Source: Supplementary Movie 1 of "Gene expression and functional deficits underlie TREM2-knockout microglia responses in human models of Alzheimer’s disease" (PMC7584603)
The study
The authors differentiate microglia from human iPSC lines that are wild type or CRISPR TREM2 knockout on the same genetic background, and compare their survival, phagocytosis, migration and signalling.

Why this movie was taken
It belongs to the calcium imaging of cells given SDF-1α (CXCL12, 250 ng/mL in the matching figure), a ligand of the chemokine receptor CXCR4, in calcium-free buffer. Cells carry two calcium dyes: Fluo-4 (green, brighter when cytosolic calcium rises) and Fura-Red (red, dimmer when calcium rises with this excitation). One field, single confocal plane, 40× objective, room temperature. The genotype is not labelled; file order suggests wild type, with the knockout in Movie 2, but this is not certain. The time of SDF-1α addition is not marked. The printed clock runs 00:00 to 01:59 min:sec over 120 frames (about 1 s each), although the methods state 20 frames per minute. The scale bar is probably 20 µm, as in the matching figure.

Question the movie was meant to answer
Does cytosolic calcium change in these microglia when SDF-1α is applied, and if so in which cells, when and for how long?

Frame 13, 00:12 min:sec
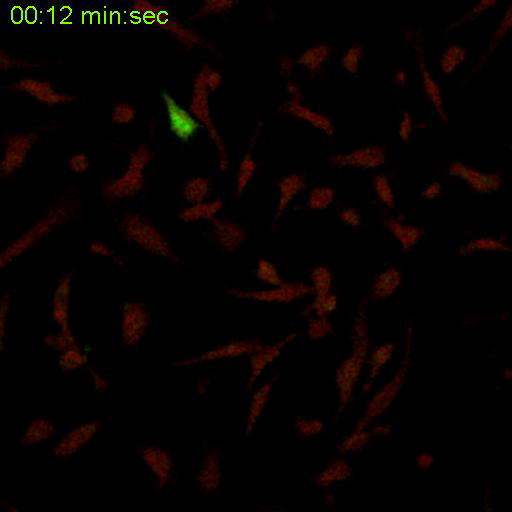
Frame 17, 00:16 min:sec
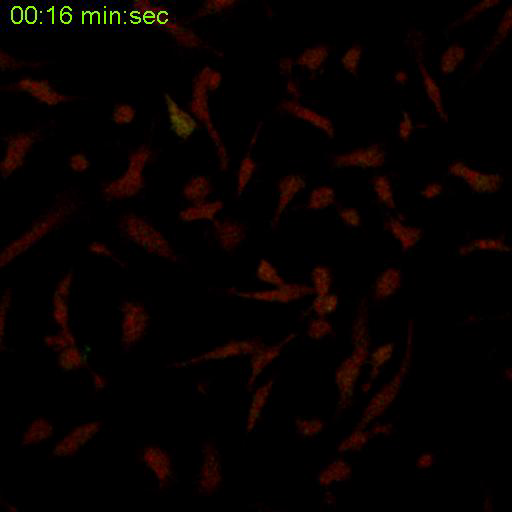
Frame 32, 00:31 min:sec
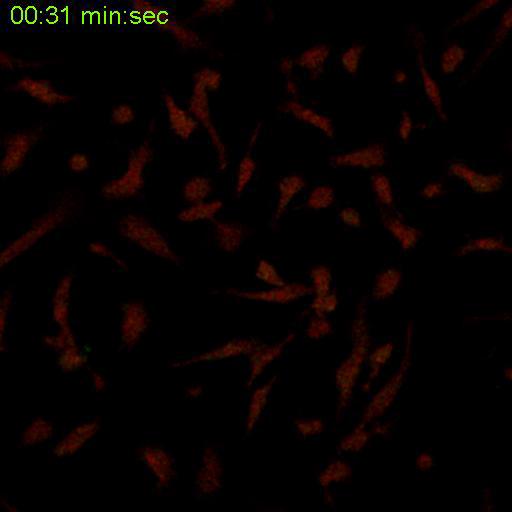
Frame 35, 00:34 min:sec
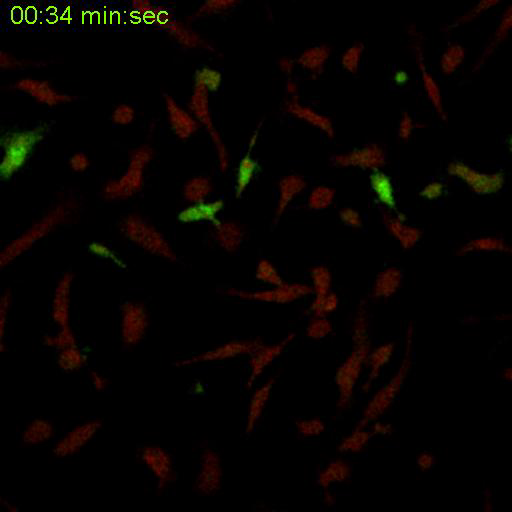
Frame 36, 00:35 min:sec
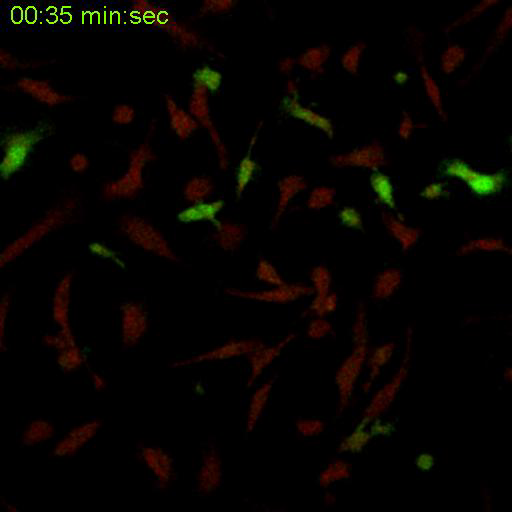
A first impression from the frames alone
Two onset styles: slow ramps outside the burst, abrupt rises in its first wave. The isolated events tend to creep up for several seconds before surging. The elongated cell already looks slightly Fluo-4 rich at 01:00-01:04, before its 01:07 peak. The same cell went from rest to strong release within about two frames at the burst. A slow ramp is expected when IP3 or store load drifts toward threshold, while a sudden receptor-driven rise in IP3 should cross it quickly. Onset slope might therefore separate spontaneous from evoked release in a movie with no marked addition. The 01:55 event is a counterexample, since it jumps in one second.

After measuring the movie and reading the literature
Late calcium spikes creep up before they surge
In one movie of human microglia given a chemokine, all 13 first-wave calcium spikes jump up from rest while 7 of 8 spikes outside the burst are preceded by roughly 10-35 seconds of slow rise, but similar slow starts also occur inside the drug response, so they do not mark a spike as spontaneous.

Microglia given SDF-1a release calcium from internal stores. The first reader saw abrupt rises in the main burst and slow ramps outside it, and proposed that onset separates evoked from spontaneous release. The tests that would settle cause (dose series, buffer-only addition, CXCR4 block) are not in the files.

Seen: in Movie 1 none of 13 first-wave events has a foot above the noise of quiet periods, while 7 of 8 events outside the burst do (medians 0.2% and 6.9% of peak, p=0.0001). Eroded ROIs agree, and Fura-Red falls in 5 of those 7 feet. The foot, not always the surge, differs: the wedge cell creeps for about 12 frames, then makes 80% of its rise in one.

The source figures fix time. Spikes in Supplementary Fig. 4 match the movies at 3 s per frame, as in Methods. The printed clock is three times too short, Movie 1 is wild type, Movie 2 knockout, and SDF-1a arrives near 90 s, about frame 31. Feet last roughly 10-35 s.

This weakens the proposed reading. Both pre-addition events, one per movie, have feet, as it predicts. But the curved, round and elongated-cell events occur 50-110 s after addition with agonist present, so their origin is unknown. Inside the response, feet pass the noise limit in 2 of 3 wild-type and 4 of 5 knockout events at frames 38-44. The wild-type event at frame 116, long after the response, has none.

Foot size follows latency within the wild-type response (frames 34-41, n=16, rho 0.78, p=0.0007) and across first post-addition events (n=20, rho 0.89). The relation stops there: among the 7 events from frame 48 on it is absent (rho -0.25), and in the knockout it is not significant (n=9, p=0.17). The knockout's larger feet vanish as evidence once latency is matched (p=0.14; partial r 0.16), and only 3 of its 9 later events show a Fura-Red fall of 3% or more.

Untested: the cause. Fast and slow approach to an IP3 threshold fits, as in HEK cells where more IP3 gives faster-rising signals, but IP3 was not measured. Slow mixing, store refilling, sensitisation and, in some cells, a wave spreading along the cell remain possible.

The paper plots these traces in Supplementary Fig. 4; I found no comment on onset. Verdict: the observation is confirmed in one wild-type field and partly repeated in one knockout field; the classifier is not supported; the behaviour is a new case of a known kind.

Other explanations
1. Foot = spontaneous, sharp = evoked (first reader). For: 2 of 2 pre-addition events have feet (WT f13 6.3%, KO f23 4.6%) and 0 of 13 WT first-wave events do. Against: feet pass the 99th percentile in 2 of 3 WT and 4 of 5 KO events at f38-44, inside the response; WT events at f48-68 occur with agonist present and their origin is unknown; f116, long after the response, has none. Needs buffer-only and CXCR4-blocked fields, which do not exist here. About 15%; as a per-event classifier it fails.
2. Slowly spreading local wave averaged over the ROI. For: curved cell 25/22 starts at one end and reaches the other one or two frames later; KO cells 21 and 4 are uneven. Against: in cells 18 and KO 28 most quarters rise together. Checked in 7 footed events only. About 15%.
3. Slow mixing of SDF-1a, so late cells see a gradual rise. For: gives the same foot-latency link within f34-41; onset against x rho 0.49, p=0.056. Against: feet also occur before addition. About 15%; not excluded for evoked cells.
4. Optical or display artefact. Against in Movie 1: eroded ROIs, rings near flat, Fura-Red fall in 5 of 7, no drift. Not fully excluded for KO cells 25, 47 and 21. About 5%.

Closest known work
Nearest opened: PMC7253181 (passages): HEK cells in calcium-free medium; more IP3 photorelease gives slow-, intermediate-, then fast-rising global signals. Same: rise speed follows IP3 drive. Differs: imposed IP3, other cells, faster imaging, no spontaneous-evoked test.
PMC3201978 (passages): astrocytes; 10-90% rise time and latency by agonist and dose, with buffer-only spontaneous signals. Differs: other cells and ligands; pre-surge foot not among its four parameters.
PMC8906810 and PMC12424127, iPSC-microglia: opened by keyword; no passage on onset rise (first) or on SDF-1 or spontaneous events (second) found.
Abstract only: PMC2917103, PMC3903530.
Established knowledge, no paper opened: gradual pacemaker rise before IP3-driven spikes.
Left as new: the foot measured in SDF-1a-treated human microglia, and its growth with latency in one wild-type field.

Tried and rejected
Larger feet in the knockout: rejected after latency matching. Latency as a rule for all events: narrowed, since it is absent at f48 and later. Printed clock as seconds: rejected (Supplementary Fig. 4). 10-90% rise time as discriminator: weaker than the foot. Small amplitude as the cause: lowers but does not remove the link in Movie 1. Drift, duplicates, saturation: rejected. Cell 32's first-frame decay, cell 46's small f11 rise and KO cell 20's slow low rise could not be scored by the rule.

